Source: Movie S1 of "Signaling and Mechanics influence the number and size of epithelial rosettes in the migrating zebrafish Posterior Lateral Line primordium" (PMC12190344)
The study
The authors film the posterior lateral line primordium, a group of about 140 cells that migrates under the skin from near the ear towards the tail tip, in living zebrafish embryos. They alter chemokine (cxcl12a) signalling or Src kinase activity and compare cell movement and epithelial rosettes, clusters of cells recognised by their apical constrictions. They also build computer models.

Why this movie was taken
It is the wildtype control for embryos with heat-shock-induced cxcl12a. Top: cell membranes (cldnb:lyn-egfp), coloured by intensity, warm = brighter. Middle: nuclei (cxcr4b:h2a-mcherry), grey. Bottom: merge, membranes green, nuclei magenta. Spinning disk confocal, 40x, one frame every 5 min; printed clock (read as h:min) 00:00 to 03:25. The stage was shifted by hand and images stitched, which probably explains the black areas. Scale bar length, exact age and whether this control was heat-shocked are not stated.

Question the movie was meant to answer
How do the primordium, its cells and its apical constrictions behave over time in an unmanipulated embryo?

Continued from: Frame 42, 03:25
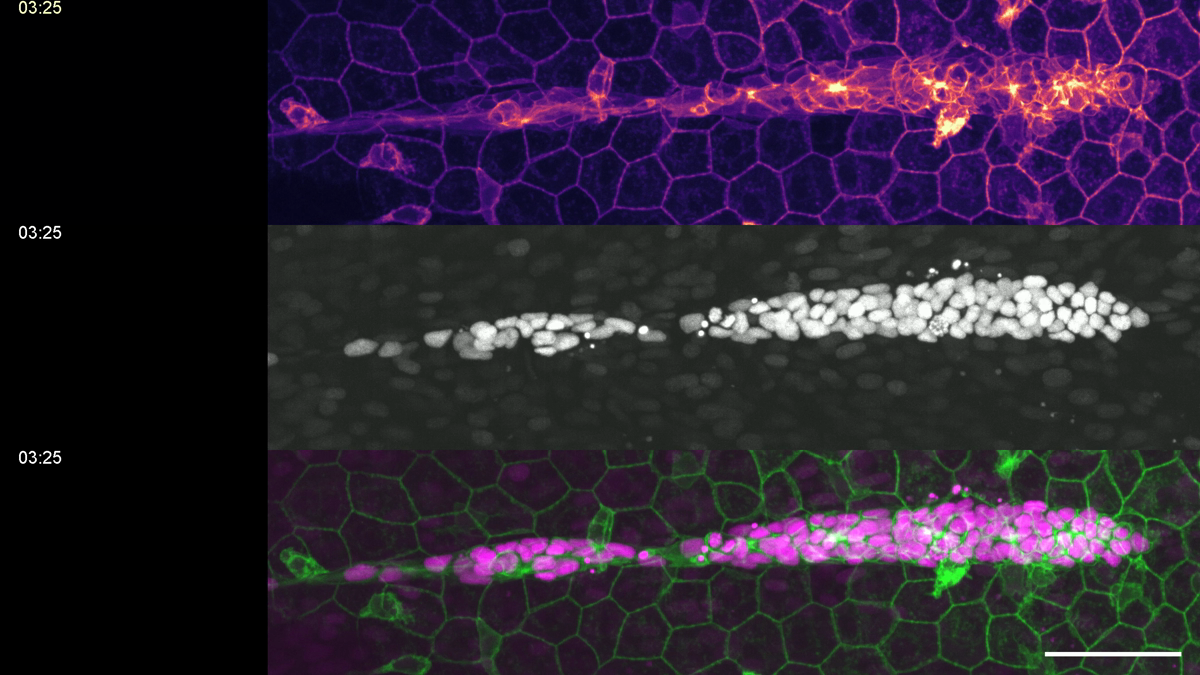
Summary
The primordium is a cohesive epithelial group that pulls itself tailward while organising its rear cells into rosettes. Other work shows that it senses Cxcl12a through Cxcr4b and that rear cells remove it through Ackr3b, making a self-generated gradient (PMC7688310); none of this is labelled here. From 00:00 to 03:25 its front advances nearly five scale bars past almost stationary skin cells, fastest around 01:00-02:00. Apical foci travel with the cells. A forward focus gathers behind the tip by 01:00 and fades around 02:00; another, nearer the mid-body foci, becomes discrete from 02:40 and persists. The rear cells move more slowly than the front, so the group, including its rear cluster, stretches from about 3 to 5 scale bars. One faint rear focus can be followed throughout, and its distance to the next focus triples, from about 0.5 to 1.65 scale bars. A neck thins by 02:40, and a nucleus-free gap, still bridged by membrane, opens by 03:25. A neuromast is therefore probably being deposited, though separation is incomplete. Cells divide throughout, from tip to neck, without halting migration. Probable apoptotic fragments appear just ahead of the front by 00:10, in the neck from 02:40 and along a front flank from about 02:45.

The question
The movie answers the question partly. It clearly shows persistent, directed migration, with a faster front and slower rear (00:00, 01:00, 02:05, 03:25). The established apical constrictions persist and move with the cells; their spacing widens modestly within the main body but greatly between it and the rear rosette (01:00 to 03:25). Rosette formation at the front is less certain, because centres come and go in a dense mesh and bright skin cells overlap it. Deposition begins but is not completed (02:40, 03:25). Individual cells are followed mainly through divisions, not tracked. Chemokine and Src activity are not visible, and with one embryo, possibly heat-shocked, the movie sets a baseline but cannot explain the mechanism.

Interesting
1. Probable cell death lies where the rear cluster separates (02:40, 03:25), but cells also divide there, and nuclei fragment ahead of the front and along a flank too. In the study's morpholino control, a rear cluster separates without obvious fragments in the neck, so death is probably not required for deposition. I am fairly confident of fragmentation, but not of its cause; heat shock, light damage or normal turnover are possible. Caspase reporters, caspase inhibition and unimaged, unheated controls would test this.

2. The forward focus of 01:00 and the discrete one of 02:40 are probably different centres: the first pulls about one scale bar ahead of the nearest mid-body focus before fading, whereas the second lies only about half a scale bar ahead. Rosettes may therefore settle from several competing attempts, the one nearer existing rosettes stabilising first. My confidence is moderate, because the second centre is faint between about 01:25 and 01:45. Faster 3D imaging of ZO-1 and myosin with cell tracking, with and without Fgf inhibition, would test this.

3. Cells divide in the leading region, mid-body, neck, trailing file and rear cluster, and even at the tip (around 03:00), and the tip's shape changes as flanking cells catch up. Forward drive is probably shared, so no single leader is essential. I am confident of the divisions, but only moderately of shared drive. Tracking photoconverted tip cells and ablating single leaders would test it.

